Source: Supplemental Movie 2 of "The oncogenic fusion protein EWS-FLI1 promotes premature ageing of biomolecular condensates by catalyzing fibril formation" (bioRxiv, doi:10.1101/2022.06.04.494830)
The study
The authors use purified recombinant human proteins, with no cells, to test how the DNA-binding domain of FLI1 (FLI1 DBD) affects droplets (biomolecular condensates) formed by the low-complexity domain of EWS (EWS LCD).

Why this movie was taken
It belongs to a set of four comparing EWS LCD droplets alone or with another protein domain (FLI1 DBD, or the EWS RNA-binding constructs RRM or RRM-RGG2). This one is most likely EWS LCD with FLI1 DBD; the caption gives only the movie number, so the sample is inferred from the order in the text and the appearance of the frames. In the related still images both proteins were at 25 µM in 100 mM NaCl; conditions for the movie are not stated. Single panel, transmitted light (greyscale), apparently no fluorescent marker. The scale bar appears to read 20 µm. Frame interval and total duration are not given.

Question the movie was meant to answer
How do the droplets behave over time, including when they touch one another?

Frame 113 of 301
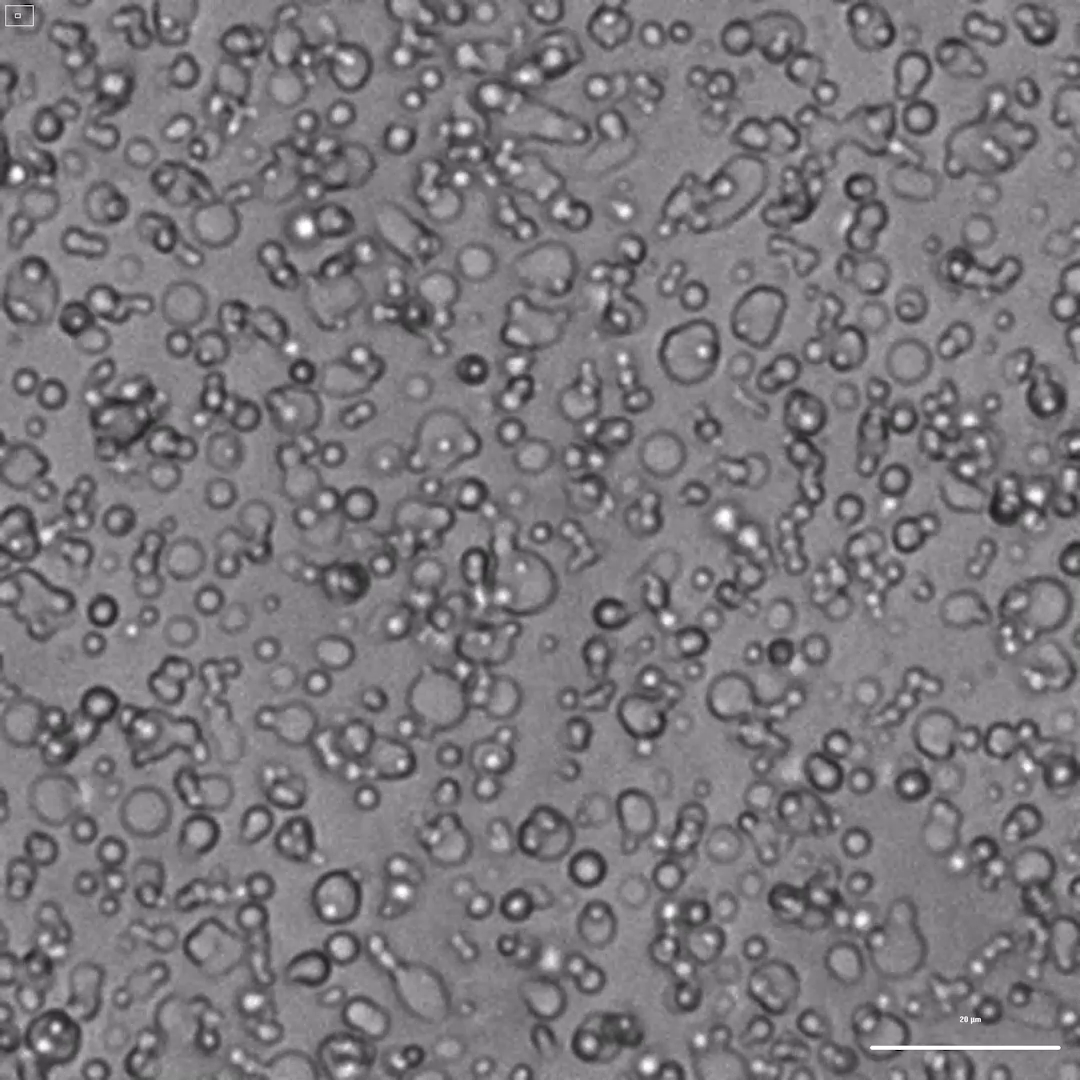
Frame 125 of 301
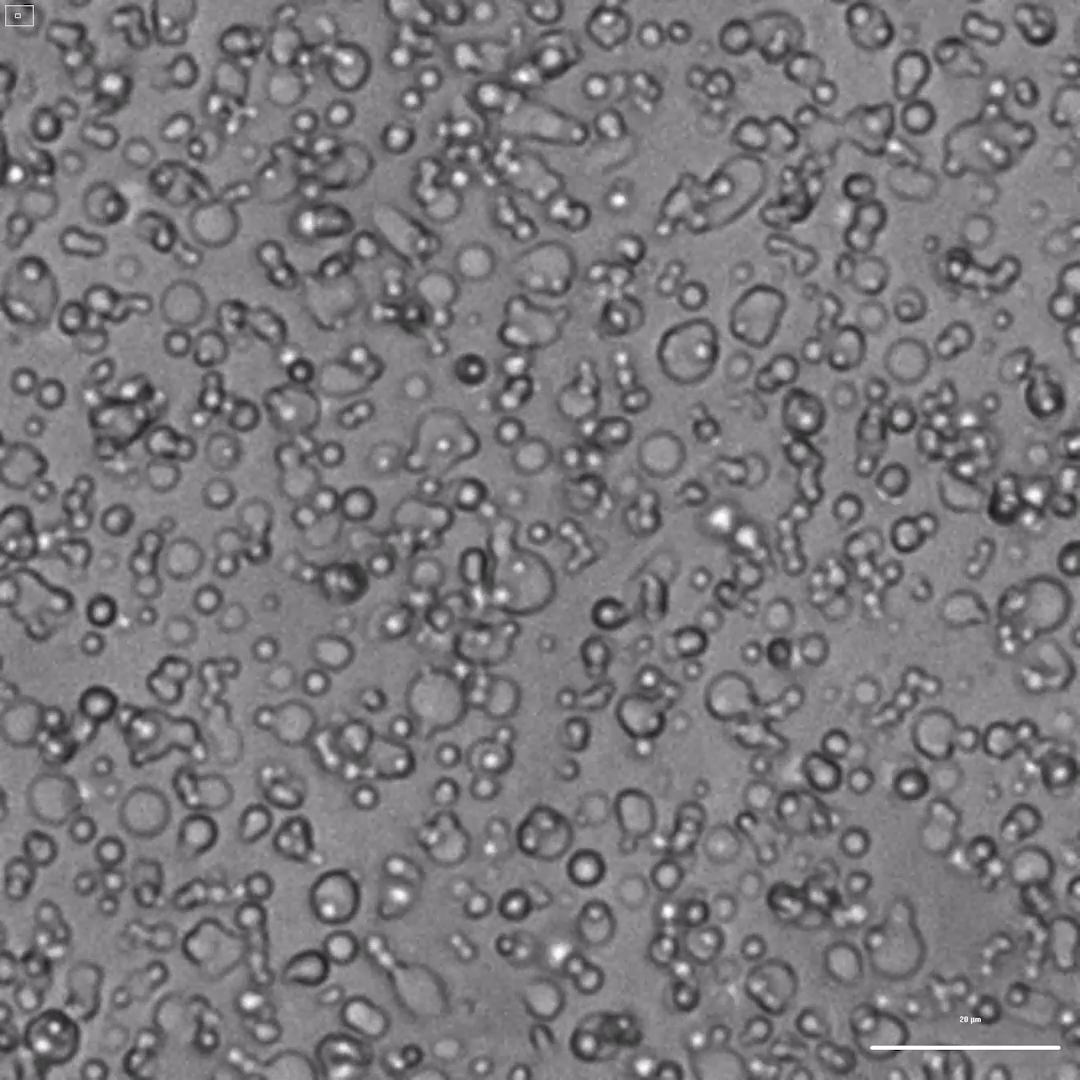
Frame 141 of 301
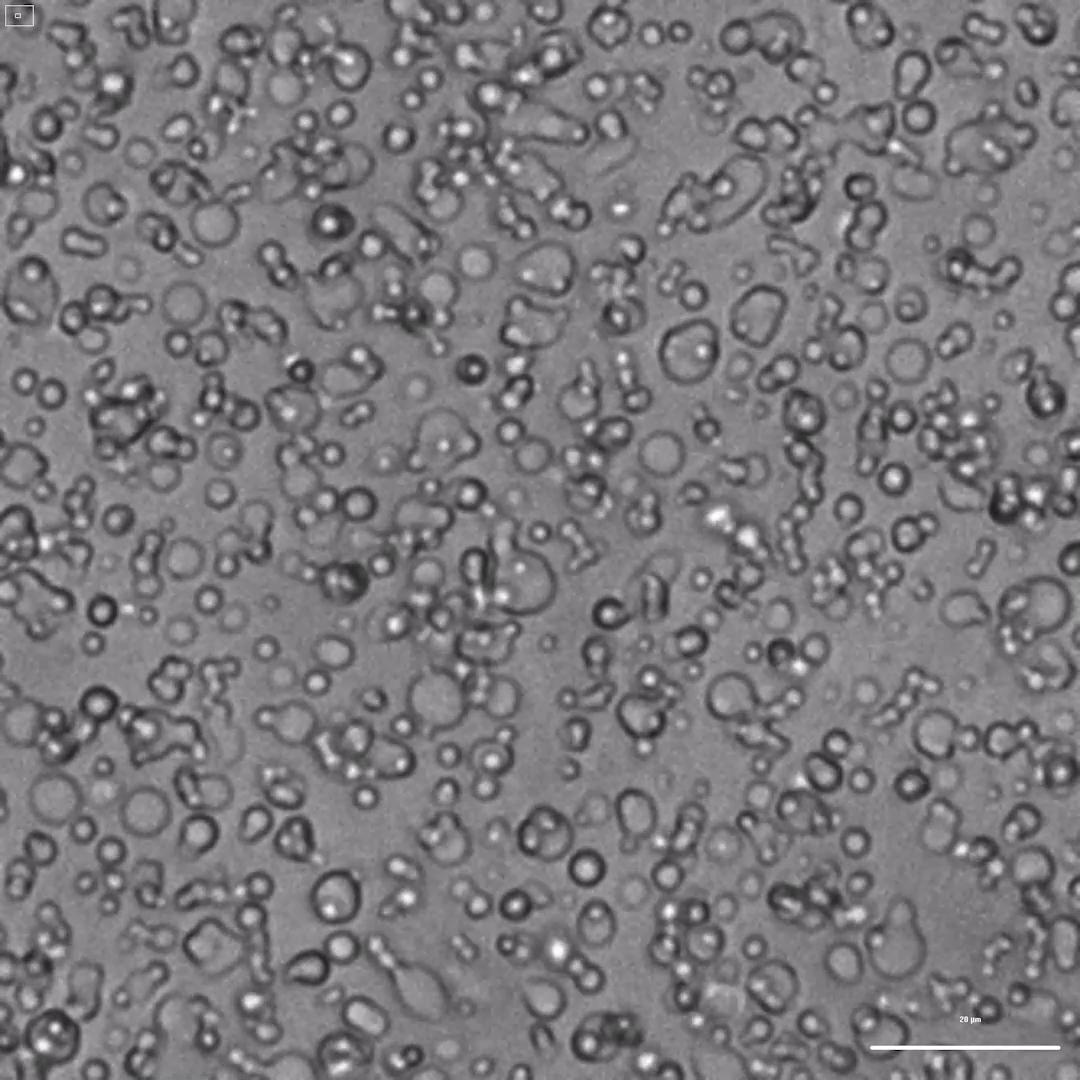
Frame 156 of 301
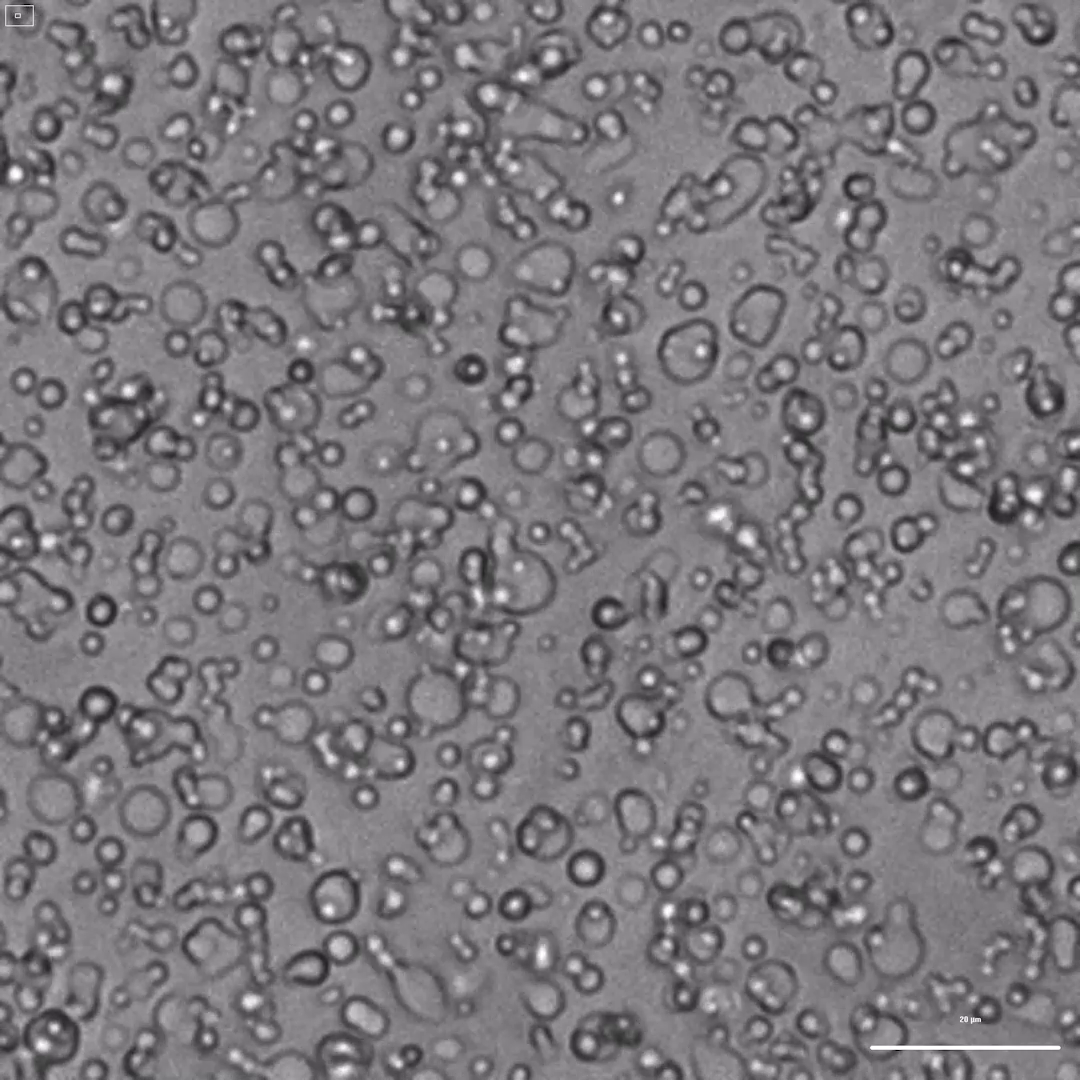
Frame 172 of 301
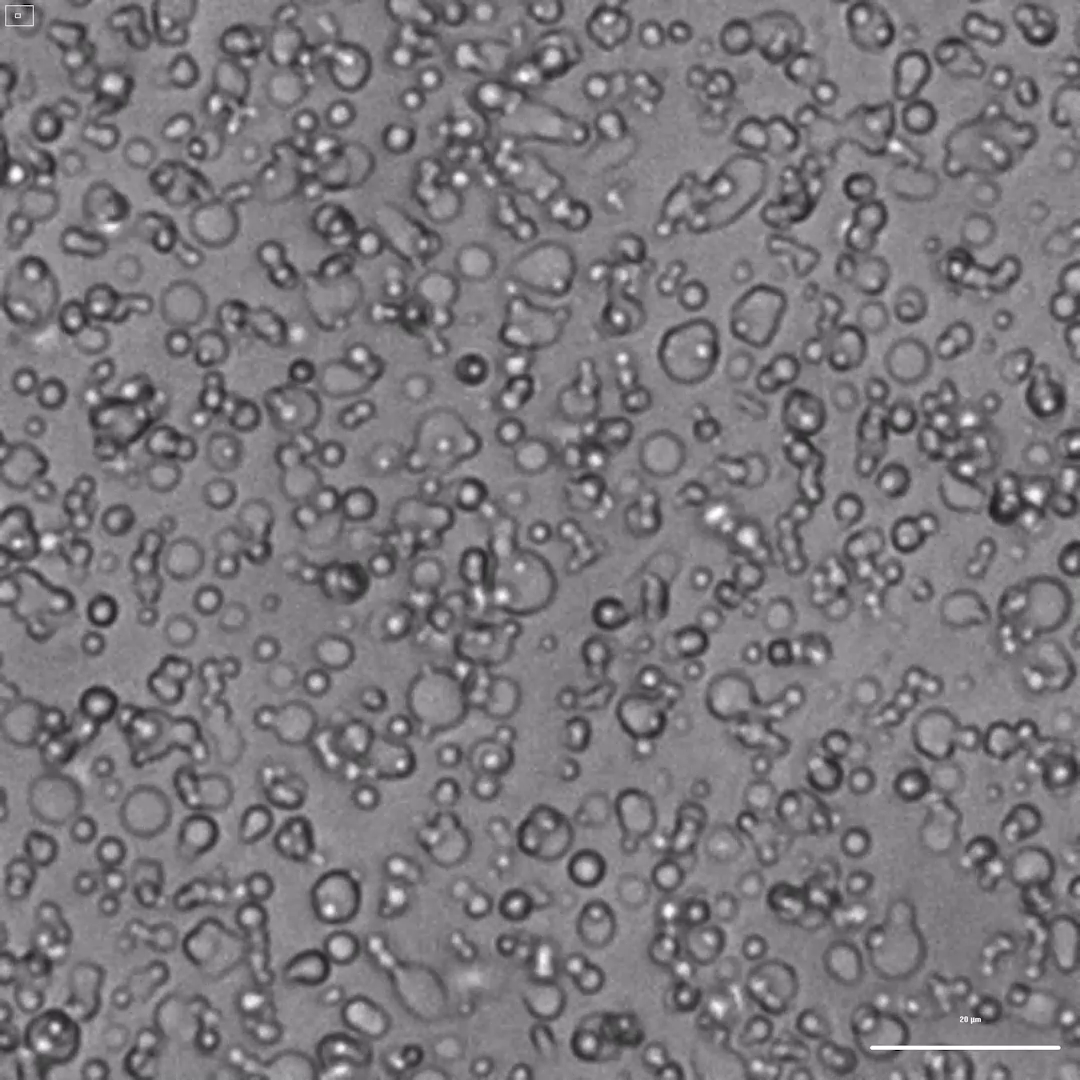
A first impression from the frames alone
Lobed clusters appear to hinge open, so joints may be flexible and not rigid necks. Seen: the branched cluster opens into a line and then a bent chain. The cluster below centre goes from a compact bright body to a rod, to a few lobes, to a bent chain about 7 µm long. The lobes stay distinct in both. Inference: if the angles between lobes really change, the contacts can roll or pivot without the droplets merging, unlike stiff sintered gel necks. That would suggest an adhesive but lubricated contact or a soft surface layer. Rigid clusters tilting through focus could imitate this.

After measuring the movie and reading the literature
Loose droplet wanders, then sticks; no hinge shown
A small protein droplet that seemed to swing on a flexible joint was, in the one cluster that could be measured, most likely a separate loose droplet that wandered beside a stuck pair and then stuck in place without merging.

Do droplets that stick without merging stay free to swivel on one another? What would settle it, 3D tracking of clusters clear of the glass, cannot be done with this movie. Two clusters were claimed to hinge; one could be measured.

In that cluster, above the scale bar, the shape change is real. Lobes A and B stay 1.9 µm apart and nearly still while a third, C, moves from beyond A to beyond B, at 4.05 px per frame against 0.88 px for a static droplet. Rigid tilting with A and B stationary cannot do this.

A permanent joint does not explain it either. In 12 of 98 tracked frames, mainly one excursion around frames 59-70, C is over 22 px, up to 3.3 µm, from both neighbours; when attached it sits 1.79 µm from B. Projection shortens distances, never lengthens them. C diffuses no more slowly than other loose beads. The simplest reading is a separate droplet that loiters, then sticks beside B around frames 119-124 and keeps its own outline. Afterwards the angle stays at 123 ± 3 degrees, but this does not prove a stiff joint, because C may be stuck to the glass.

The second cluster's story probably joins two bodies: the rod and the defocused future chain are visible together, about 9 µm apart. Its later bending cannot be judged over a stationary droplet.

Is arrival followed by sticking unusual here? A search found 22 possible mobile-to-static changes; of the 10 inspected, 4 (C among them) look like a bead arriving and remaining a lobe, and the others are ambiguous, mislinked or otherwise different. In Movies 1 and 3 a loitering droplet instead ended in one round droplet, one event each. Lingering itself is thus not special; the contrast in outcome is suggestive, not counted across movies, and sample identities are inferred.

Against my reading: if beads may not overlap in projection, free walks linger as closely as C in only 0.1-11% of simulations, versus 12-29% if they may. C does overlap B, and was chosen because it lingered. Its median distance equals contact, and a faint line joins it to A in a few frames. Weak reversible attraction or a thin tether therefore remains possible (18%); a permanent hinge I put at 8%.

The paper already states that these condensates do not coalesce; Fig. 2a and Supplementary Fig. 8 show joined, irregular bodies. The nearest opened paper, on kinetically trapped FUS LC condensates (PMC8811844), shows sticking without fusion. Only single-bead detail is added.

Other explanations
1. Permanently attached, freely hinged or rolling contact (first reader): about 8%. For: angle change genuine, neighbours stay distinct. Against: C exceeds contact length from both neighbours, the pivot would have to move from A to B, brightness relation has the wrong sign.
2. Weak reversible attraction, or thin invisible tether: about 18%. For: median distance equals contact; hard-core walks rarely linger so long; a faint strand-like line joins C and A in frames 43-45 and 55. Against: strand not persistent, diffusion not slowed, passage from A to B, selected track.
3. Rigid cluster tilting through focus: about 1% for cluster 1 (A, B stationary). For cluster 2, a probable part of the rod and chain changes and inseparable from bending.
4. Drift, compression or duplicate frames: about 1% (static droplet step 0.88 px).

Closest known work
PMC8811844 (opened, passages), nearest: FUS LC condensates, a related FET low-complexity domain, held as juxtaposed distinct condensates with arrested coalescence and altered interface. Same: stick without fusing. Differs: cold-trapped, no FLI1 DBD; no hinge or approach tracks in passages read.
PMC10697960 (opened, passages): alpha-synuclein acts as a Pickering agent and suppresses TDP-43 PrLD-RNA droplet coalescence. Same: a surface layer blocks fusion. Differs: different protein; no joint motion in passages read.
PMC11788481 (abstract opening only): simulated kinetic arrest of coalescence. PMC8514506 (abstract opening only): shear relaxation and fusion. PMC11162426 (abstract opening only): freely jointed active droplets. PMC5473892 (abstract opening only): DNA-functionalised droplet assembly.
Left as new: only single-bead detail (wander, then stick as a lobe), which is the expected route to the paper's non-fusing clusters.

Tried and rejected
Rigid tilt for cluster 1: rejected. Permanent fixed-length hinge: rejected on 22-31 px separation. My first-draft claim that the settled joint is stiff: withdrawn, since sticking to the glass gives the same constant angle. Rigidity test of cluster 2: abandoned, a static droplet masquerades as a lobe. Tracks lost or contaminated when C overlaps B: C tracked in 98 of 118 early frames; B in frames 88-108 not used. First diffusion survey included scale-bar ends at y = 1047; repeated without. Control area measurements: Movie 3 large droplet 3194 px at frame 1, about 3550 after frame 266 with its small neighbour gone; Movie 1 3523 to 4200-4300; intermediate values merge touching outlines and are unusable. Mobile-to-static survey is semi-manual, includes wrong links, and has no control-movie counterpart.

